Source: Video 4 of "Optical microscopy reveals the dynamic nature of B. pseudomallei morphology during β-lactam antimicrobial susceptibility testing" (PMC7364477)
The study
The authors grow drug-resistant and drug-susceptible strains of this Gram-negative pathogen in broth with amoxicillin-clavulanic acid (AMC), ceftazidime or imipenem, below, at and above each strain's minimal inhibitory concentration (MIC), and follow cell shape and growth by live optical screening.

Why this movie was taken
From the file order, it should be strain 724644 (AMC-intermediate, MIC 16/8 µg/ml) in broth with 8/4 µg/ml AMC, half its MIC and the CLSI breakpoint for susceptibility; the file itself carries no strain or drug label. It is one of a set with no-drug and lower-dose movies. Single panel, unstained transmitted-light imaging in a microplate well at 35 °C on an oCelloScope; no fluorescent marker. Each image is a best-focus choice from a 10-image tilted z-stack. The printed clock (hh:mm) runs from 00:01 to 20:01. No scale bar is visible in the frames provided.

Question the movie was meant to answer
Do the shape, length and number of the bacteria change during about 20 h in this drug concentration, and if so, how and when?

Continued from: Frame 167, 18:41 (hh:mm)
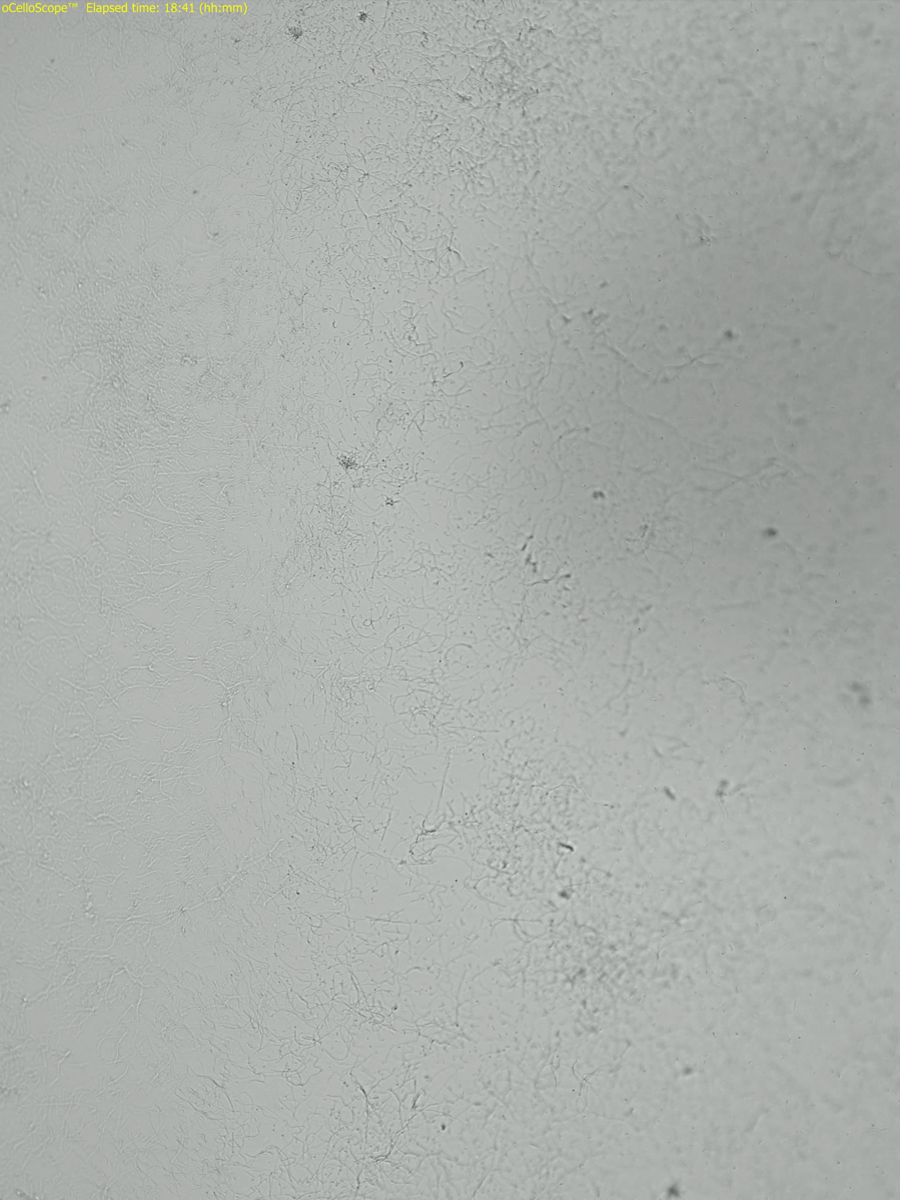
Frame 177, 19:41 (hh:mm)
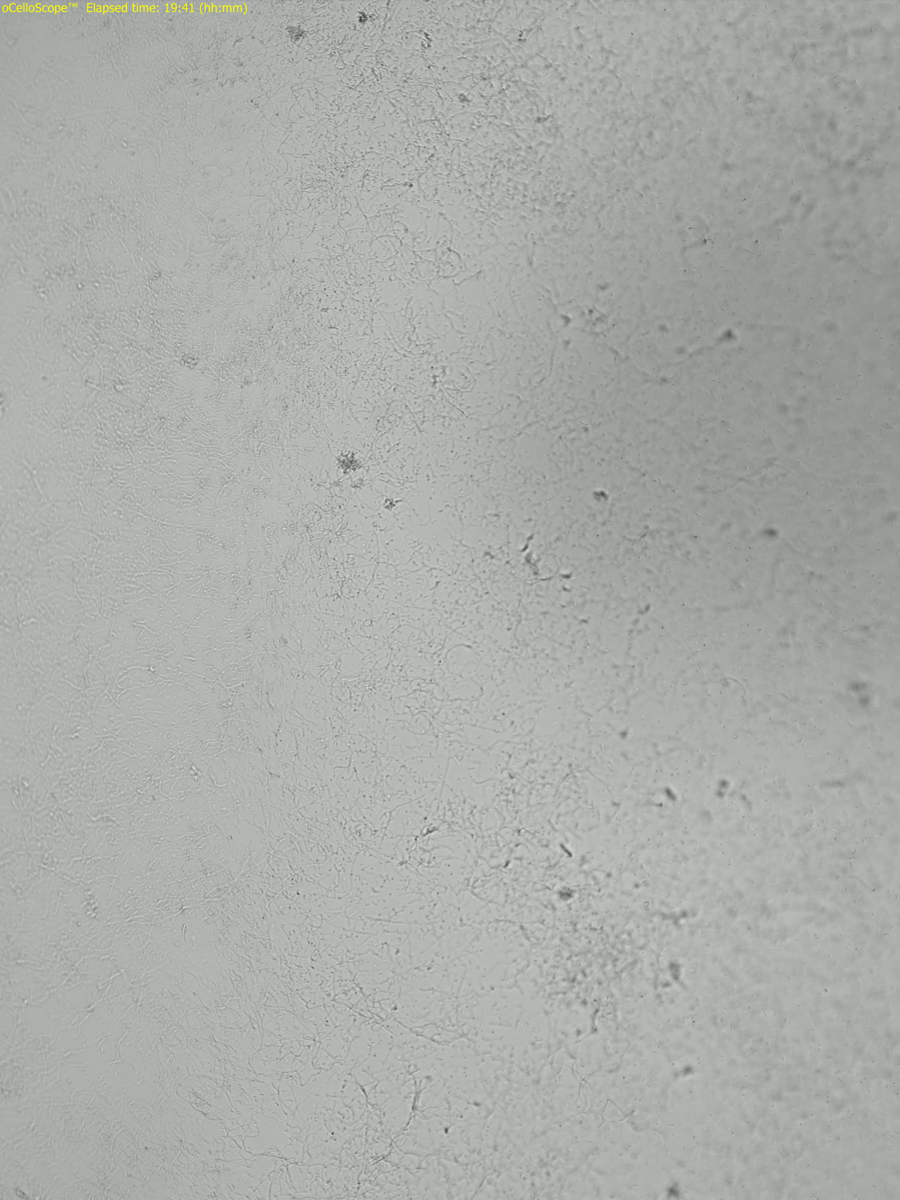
The surviving bacteria are still adding biomass, and short cells are very probably becoming a larger share of the population. The focus beside the angular debris darkens by about 19:01, then its edge spreads while two satellite knots next to it enlarge through 19:41. Growth outward from fixed sites fits microcolonies better than drifting filaments. The rosette among the old filaments gains over a third in footprint within the hour, with smaller clumps growing beside it. The compact clump that appeared on bare ground at about 17:40 also enlarges. It lies apart from the star-shaped knots, which stay pale and do not thicken, so it was probably founded by a cell or small cluster that settled there, and the old stars show no sign of revival.

Specks and short, kinked pieces are now common between the old filaments, well outside the foci. This supports septation returning as active amoxicillin falls, with daughters dispersing, although lysis fragments would look alike and part of the last step may be a focus shift, because the upper tangle looks more diffuse at the same time. Many long filaments persist, so the population is mixed: the drug delayed division for most of the run, but did not sterilise the well.

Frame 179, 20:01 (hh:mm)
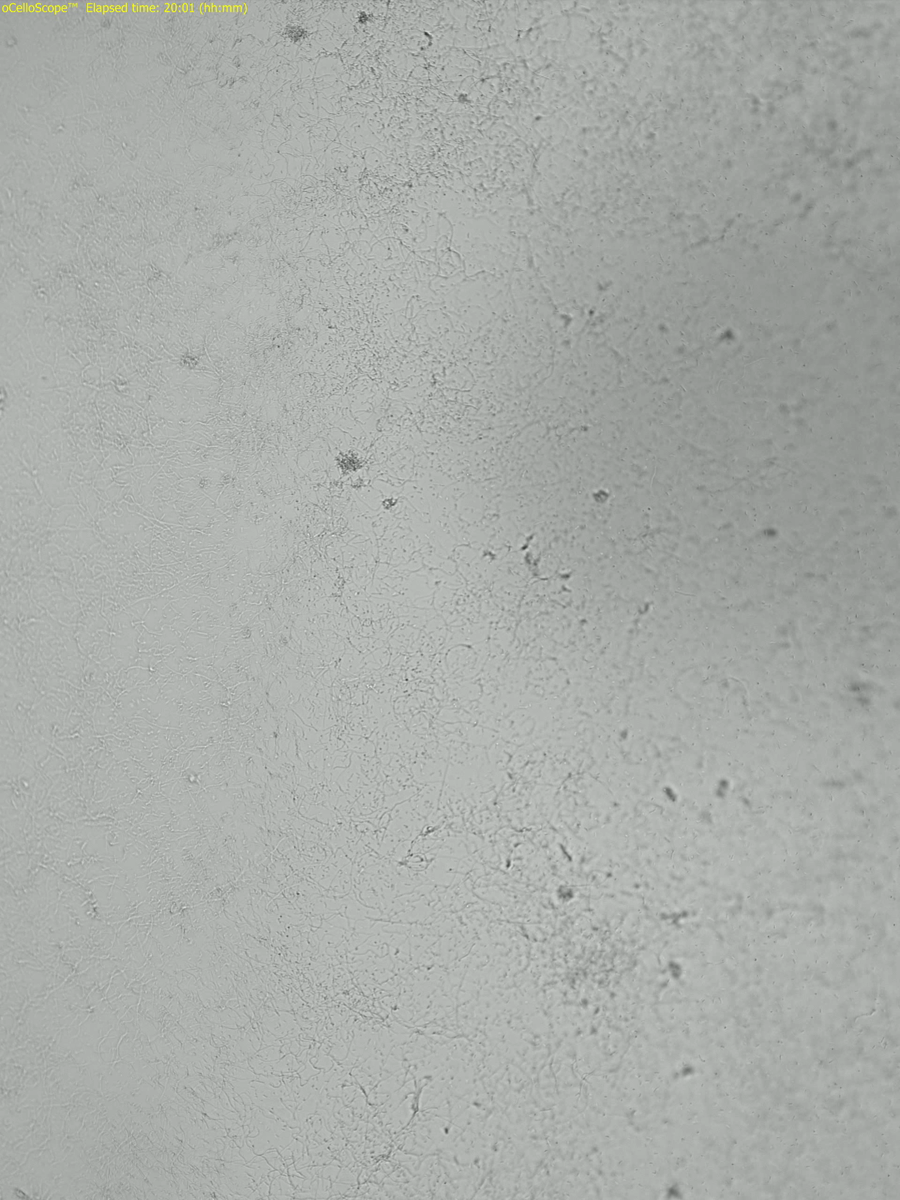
The survivors are still growing at the end of the run, and twenty minutes is enough to see it. The rosette among the old filaments gains roughly a quarter in footprint and fills at its fringe, with its small neighbours still in place and also enlarging, as expected of microcolonies adding cells at fixed sites. Specks and short pieces become more numerous between the old filaments, which fits daughters being released, though lysis debris is not excluded. The upper tangle is crisp again, so its diffuse look at 19:41 was probably focus rather than dispersal, and sharper focus may exaggerate part of the overall gain.

Over 20 h, then, the bacteria first elongated without visible division, stalled for hours, and regrew from scattered foci. The early filaments fit PBP3-type inhibition; the late recovery fits falling active amoxicillin or a tolerant subpopulation, and this movie cannot separate them. The well still passes about as much light as at the start, so total biomass is far below turbidity even though growth has restarted. Many long filaments persist and their viability is unknown. Growth at the presumed half-MIC dose is therefore delayed and uneven, not prevented.

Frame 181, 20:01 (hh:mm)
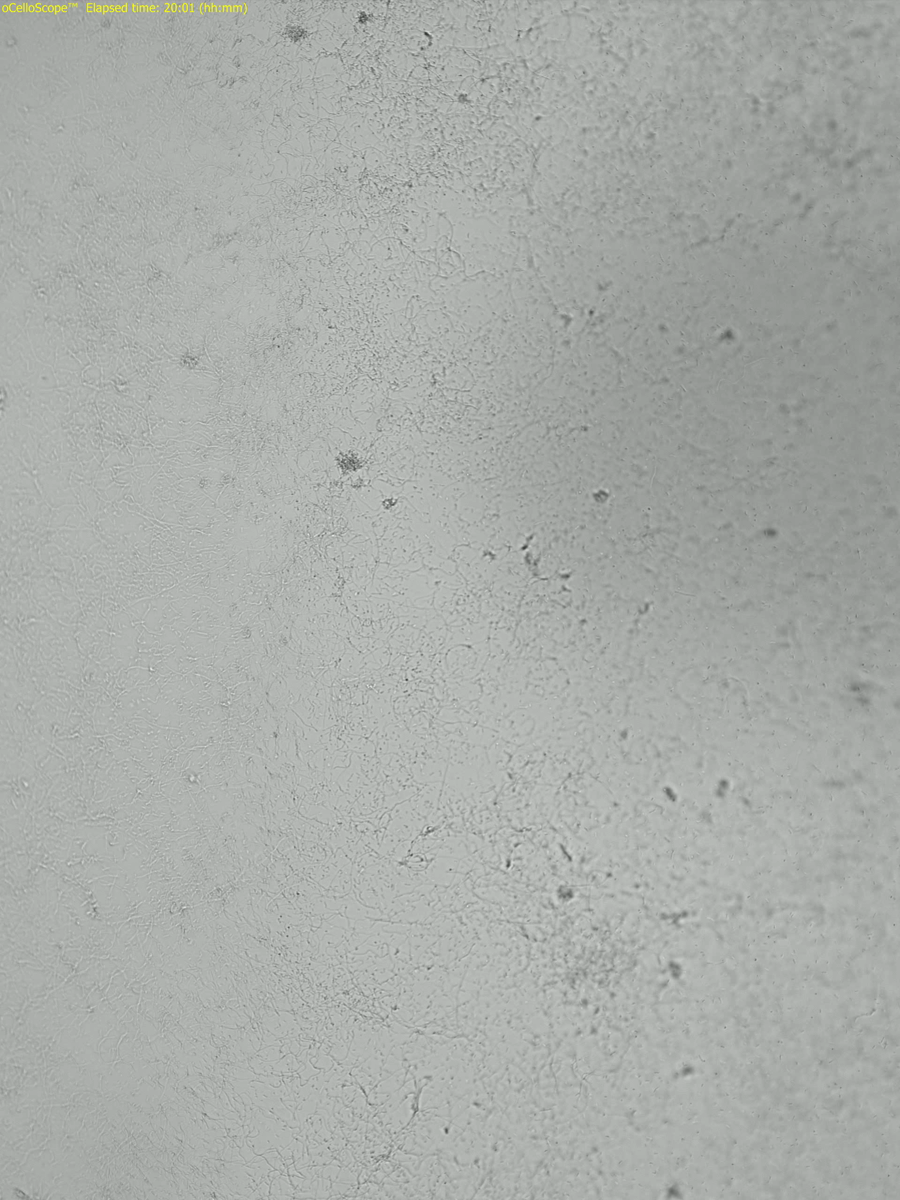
The bacteria show no change here, because the clock stays at 20:01 and the clumps, filaments and specks keep the same positions and form: the movie is holding its last image. This stillness is therefore not a second growth arrest, and it says nothing about whether the survivors would go on to fill the well.

The endpoint remains a mixed population, with compact foci that are probably microcolonies, scattered short pieces that are probably daughter cells, and many old filaments of unknown viability. Whether those short pieces are living rods or lysis fragments would need higher magnification, a viability stain or plating. Retesting the regrown cells and measuring the remaining amoxicillin would help separate drug loss from a tolerant or resistant subpopulation.

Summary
*B. pseudomallei* grows by inserting peptidoglycan along its side wall and divides by building a septum, and different PBPs serve the two processes. Amoxicillin, partly shielded from PenA by clavulanate, probably blocked the septal, PBP3-type enzyme while side-wall synthesis continued. The sparse specks at 00:01 multiplied in view as cells settled, became short rods by 02:41, then long, curving filaments that formed a mesh by about 05:00; typical outlines about trebled between 02:41 and 04:01. Lengthening slowed between about 06:00 and 07:00. From then until about 14:20 to 14:40 the mesh held most of its layout, filaments lost contrast, and neither widespread lysis nor short daughter cells appeared. A few patches then grew denser. From about 17:20 they became granular and spread, compact rosettes enlarged at fixed sites, and by 19:41 many short pieces lay among the old filaments. Survivors had therefore resumed wall growth and very probably division, as active amoxicillin fell or because a tolerant or resistant subpopulation grew out. Growth was still visible between 19:41 and 20:01, where the clock and image stop.

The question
The movie answers mostly for shape, partly for number. Specks or short rods at 00:01 to 02:41 become filaments by 05:21, which persist at 08:01 and 13:21, and short pieces are mixed with filaments at 19:41 and 20:01. Early crowding is settling followed by elongation: from 02:41 to 04:01 summed outline length rises more than fourfold, but the number of outlines by less than a fifth. Late on, separate short outlines nearly double between about 14:00 and 20:01 while rosettes enlarge, so multiplication very probably resumed, although lysis fragments could add to the specks. The well never turns turbid. Two unlabelled companion movies lose about half or more of their light over the run, one growing largely as compact clumps of short cells; a third shows filaments collapsing to dark dots by about 11 h, a loss not seen here. Because no movie carries a drug label, attributing the filaments to amoxicillin-clavulanic acid still needs the matched no-drug movie identified. Septa are not resolved.

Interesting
First, regrowth starts in scattered foci rather than across the well. This could reflect a resistant subpopulation, tolerant cells, or local drug destruction by β-lactamase. Spontaneous decay may contribute: amoxicillin lost about half its concentration in one day in another broth at 37 °C (PMC11200527). I am confident of the patchiness but not its cause. Retest the MIC of regrown cells, sequence *penA* and measure residual amoxicillin and clavulanate.

Second, filaments stall together for about eight hours without widespread lysis. They could be arrested but viable, or pale ghosts. Fading occurs at all focal depths, which a simple focus shift would not easily give, so I am moderately confident it is real. Time-lapse with a membrane-integrity dye and a membrane-potential dye, plus washout into drug-free broth, would distinguish these.

Third, the survivors seem to form both compact clumps and looser, granular patches with dispersed specks. One clump begins on bare ground at about 17:40, while star-shaped knots of old filaments nearby stay pale, so at least some colonies are probably founded by cells that settled rather than by the visible filaments reviving. Clumps might come from incomplete daughter separation, adhesion or matrix; dispersed cells might mark fuller septation. Confidence in these causes is low. High-resolution imaging with a fluorescent D-amino acid and membrane stain could show septa, and matrix staining could test adhesion.

